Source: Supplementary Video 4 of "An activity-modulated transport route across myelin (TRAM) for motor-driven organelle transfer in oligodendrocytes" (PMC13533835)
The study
The authors ask whether organelles seen in myelin's cytoplasmic spaces (inner and outer tongues, and the paranodal loops at the sheath ends) are static remnants of development or serve a function. They use mouse tissue, live mice and myelinating cultures made from embryonic mouse spinal cord, in which oligodendrocytes wrap axons.

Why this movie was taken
It belongs to the basic live-imaging description of peroxisomes in myelin sheaths in culture, apparently without drug treatment (it seems to match Fig. 2c). Grey: tdTomato, expressed in some oligodendrocytes after tamoxifen, filling the cytoplasmic spaces of their sheaths. Green: mEos2-PTS1, marking oligodendrocyte peroxisomes. In the related figure, the paranodal regions of adjacent sheaths are separated by a node of Ranvier. Single panel; printed clock from 0 to 130 s, one frame every 10 s. No scale bar is visible. Objects can leave the focal plane. The exact microscope used for this clip is not stated.

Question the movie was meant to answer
What do individual peroxisomes in the myelin sheath do over time, and where are they relative to the sheath's end?

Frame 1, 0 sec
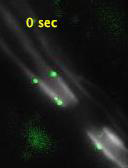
Two myelin sheaths probably meet here across a node of Ranvier, each ending in a cuff of cytoplasm-filled paranodal loops wound around the axon. Compact myelin squeezes out nearly all its cytoplasm, so tdTomato fills only the tongues and loops. It is therefore faint along the internode and brighter at each sheath end, where two parallel walls look like an optical section through the loops on either side of the unlabelled axon. The dark gap between the ends fits the node, though no nodal marker confirms it.

The loops are continuous with the inner and outer tongues, which gives organelles a narrow route, known from other work to contain microtubules, back toward the distant oligodendrocyte cell body. Peroxisomes, marked by mEos2-PTS1, oxidise very-long-chain fatty acids, help make plasmalogens and handle hydrogen peroxide, so local placement could support sheath lipids and perhaps the axon.

At the start, one sheath holds a peroxisome on each wall where the bright paranodal region begins, plus a touching pair close to its nodal end; the opposite sheath has one along its wall. The pair could be two neighbours or one dividing organelle. The diffuse signal outside the sheaths is probably out of focus. A single frame cannot tell parked peroxisomes from travelling ones; the next 130 s test that.

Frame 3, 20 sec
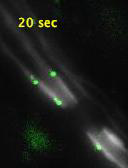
The sheath appears to be moving one small peroxisome toward its end while the others stay put. At 10 s a dim mEos2-PTS1 spot, not visible at the start, lies on the internodal side of the parked peroxisome, along the same wall. By 20 s it sits almost against that peroxisome, having covered about a third of the bright paranodal region's length in 10 s.

Moving along the narrow cytoplasmic channel while neighbours hardly shift argues against drift of the whole sheath. It probably reflects motor-driven transport on microtubules, although one step cannot exclude diffusion. The newcomer may have come from farther along the internode or from out of focus; it could also have left the parked peroxisome before 10 s and be returning.

The touching pair has not separated, and the opposite sheath's peroxisome holds its place, which suggests tethering or confinement among the loops. The two spots now close together need not have fused.

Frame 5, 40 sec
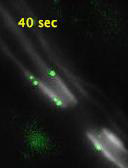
The sheath's moving peroxisome has stopped where the bright paranodal region begins, beside the one already parked there. After its 10 s run it holds nearly the same place from 20 to 40 s, with a small gap between the two mEos2-PTS1 spots. They therefore show no sign of having fused, and the newcomer has not passed its neighbour.

A quick move followed by a halt fits the directed runs and static periods described for peroxisomes in other cells (PMC5888202). Free diffusion fits less well: it would probably have kept the organelle wandering back and forth, yet its later 10 s shifts are only about a tenth of the first step. The motor may have let go of its microtubule, or the peroxisome may be tethered or held up where the channel meets the loops; the movie cannot separate these.

The newcomer brightens steadily, too fast for import of new reporter to be likely, so it has probably come into focus. The touching pair near the sheath end and the opposite sheath's peroxisome stay put, so most peroxisomes here are parked on this timescale.

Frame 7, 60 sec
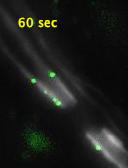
The sheath now appears to be sending a peroxisome into the paranodal region, so the halt at its entrance was a pause. By 50 s the two mEos2-PTS1 spots there have come together into one. At 60 s one remains, while a dimmer spot lies along the same wall, over a third of the way to the sheath end.

This pattern suggests that one organelle joined its neighbour and one then left toward the node, probably restarting motor-driven transport. The spots merge for a frame, so the movie cannot tell whether the newcomer passed the parked peroxisome or took its place while the parked one moved on. Brief contact followed by separation is more likely than fusion and fission, although a separate peroxisome rising into focus remains possible.

The touching pair nearer the sheath end is still there, as are the peroxisomes on the other wall and in the opposite sheath. Movement therefore remains selective, and parking at the entrance can be reversible.

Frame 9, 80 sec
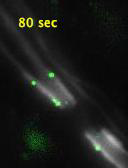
The sheath has probably carried the travelling peroxisome on to the cluster near its nodal end. By 70 s the dim mEos2-PTS1 spot midway along the wall is gone and the touching pair has swollen: its marker signal rises by about a third and fills the gap between its two spots, as a third organelle joining them would do. The parked peroxisomes do not brighten in that frame, and the distance the traveller had left is close to its earlier 10 s runs, so arrival is better supported than loss of focus.

At 80 s the cluster's signal falls most of the way back, and a faint spot appears just beside it, at the sheath end and between the two walls. Paranodal loops spiral around the axon, so a peroxisome entering a loop would leave the wall and cross over or under the axon, looking dim while out of focus. The timing suggests that one member of the cluster, perhaps the traveller itself, has just entered a loop after only a brief stop; a separate organelle rising into focus remains possible.

The peroxisomes at both entrances and on the opposite sheath's wall stay parked. A very faint patch of marker also appears between the opposite sheath's walls, close to its end, at 70 and 80 s; it may be another peroxisome lying out of focus.

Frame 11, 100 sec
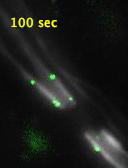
A peroxisome appears to have travelled around the sheath end, from between the two walls to the wall opposite the cluster. The faint mEos2-PTS1 spot seen at 80 s lies closer to that wall by 90 s and sits on it at 100 s, brighter and still near the node. This strengthens the idea of a path around the axon: a peroxisome following a spiral loop would look dim above or below the focal plane, then brighten and seem to slow as the path curved back into focus at the wall. Motor transport within a loop is probable, but confined diffusion could also cover so short a distance.

The cluster still shows two spots, consistent with one organelle having arrived and one having left, though their identities remain uncertain. The peroxisome at the entrance on the far wall creeps slightly toward the node, while those at the other entrance and in the opposite sheath barely shift. The paranode therefore seems to allow local circulation as well as parking.

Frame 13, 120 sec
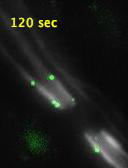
The peroxisome that reached the wall opposite the cluster has probably begun to leave the focal plane again, continuing around the axon within the paranodal loops. Its mEos2-PTS1 spot dims at 110 s and again at 120 s, while shifting only slightly outward and toward the sheath end. Bleaching is unlikely, because the parked peroxisomes largely keep their brightness. In a loop seen from the side, an organelle rounding the wall would travel mostly in depth, so fading with little sideways movement is what a spiral path predicts. A stationary organelle drifting slightly out of focus would look similar.

The two peroxisomes in the cluster stay together without fusing or separating. The one at the entrance on the cluster's wall steps back and then forward, like jitter around a tether or confined site. Its counterpart on the other wall instead holds the small step toward the node that it had made by 100 s, so parked peroxisomes may occasionally shift to a new resting place. The faint patch between the opposite sheath's walls is gone from 110 s, while the peroxisome on its wall stays nearly still. Mobility remains confined to a minority of the peroxisomes here.

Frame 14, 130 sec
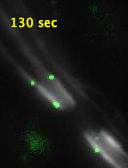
The peroxisome on the wall opposite the cluster has now left view, completing the fade that began at 110 s. It probably followed its paranodal loop over or under the axon, out of the focal plane. Its mEos2-PTS1 spot vanishes without a visible run along the wall, while the parked peroxisomes stay bright. Simple focal drift of that one organelle still cannot be excluded.

The cluster near the sheath end tightens from two spots into one compact mark. Its total marker signal hardly changes, so the two organelles have more likely closed up or overlapped in depth than gained or lost a member; one frame does not show fusion. This differs from 70 s, when the cluster grew larger and its signal rose by about a third, as expected if a third peroxisome had joined.

Both entrance peroxisomes and the one on the opposite sheath's wall stay put. Over 130 s, most peroxisomes sit parked in or beside the paranodes, while a few move locally, and none is seen crossing the presumed node.

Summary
The oligodendrocyte keeps peroxisomes in the thin cytoplasm of its myelin, here where two sheath ends probably flank a node of Ranvier. tdTomato brightens at each end, where paranodal loops wind around the axon. Most mEos2-PTS1-marked peroxisomes stay parked from 0 to 130 s: one on each wall where one sheath's paranodal region begins, a touching pair near that sheath's nodal end, and one on the opposite sheath's wall.

A minority appears to move. A small peroxisome advances toward one paranodal entrance between 10 and 20 s, then halts beside its neighbour until 40 s. The two spots merge at 50 s, and at 60 s a dim spot lies farther toward the node. At 70 s it is gone and the pair's marker signal is about a third higher, as if it had joined them. At 80 s that extra signal has mostly gone and a faint spot appears between the walls; it reaches the opposite wall by 100 s, then fades and is gone by 130 s. This fits one peroxisome making probable motor-driven, stop-and-go runs, then moving around the axon inside a loop.

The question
The movie answers this partly. Most peroxisomes sit in or beside the paranodes and barely move (compare 0, 40, 80 and 130 s), so their location is clear. Some are mobile: the best evidence is the advance from 10 to 20 s, covering about a third of the paranodal region's length, the pause to 40 s, and the passage across the sheath end from 80 to 100 s. Movement is selective and intermittent, and none is seen crossing the presumed node.

Individual histories are less certain. The brief rise in the pair at 70 s links the two halves of the journey, but spots merge, change focus and are sampled only every 10 s, so one traveller cannot be followed throughout. A faint patch between the opposite sheath's walls from 70 to 100 s may be another peroxisome out of focus. Absolute speed cannot be given without a scale bar, and motor transport, tethering and function are not tested.

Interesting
1. A peroxisome seems to pass around the axon at the sheath end (80–130 s), moving mainly across the sheath and slowing as it nears the wall. Paranodal loops may be circular transport routes. Confidence is moderate, because separate organelles could enter and leave focus; another movie of this study also shows spots shifting from side to side within a sheath end after a peroxisome runs into it. Fast volumetric imaging, with and without microtubule depolymerisation, would test it.

2. Peroxisomes park on both walls where the bright paranodal region begins, and the newcomer pauses there too. This boundary may be a tethering site or bottleneck. The parking is clear, but its cause is a guess and one sheath is a small sample. Mapping dwell sites across many sheaths, alongside microtubules, ER and electron microscopy, would test it.

3. The pair near the node stays in contact throughout, resolving as two spots in most frames and as one compact mark at 90 and 130 s without a clear change in signal. It could be tethered neighbours, or one organelle stalled in division. Confidence in either is low. Bleaching the marker in one spot would show whether matrix protein is shared (photoconverted mEos2 would overlap with tdTomato), and super-resolution imaging of membrane and DRP1 could reveal a constriction.

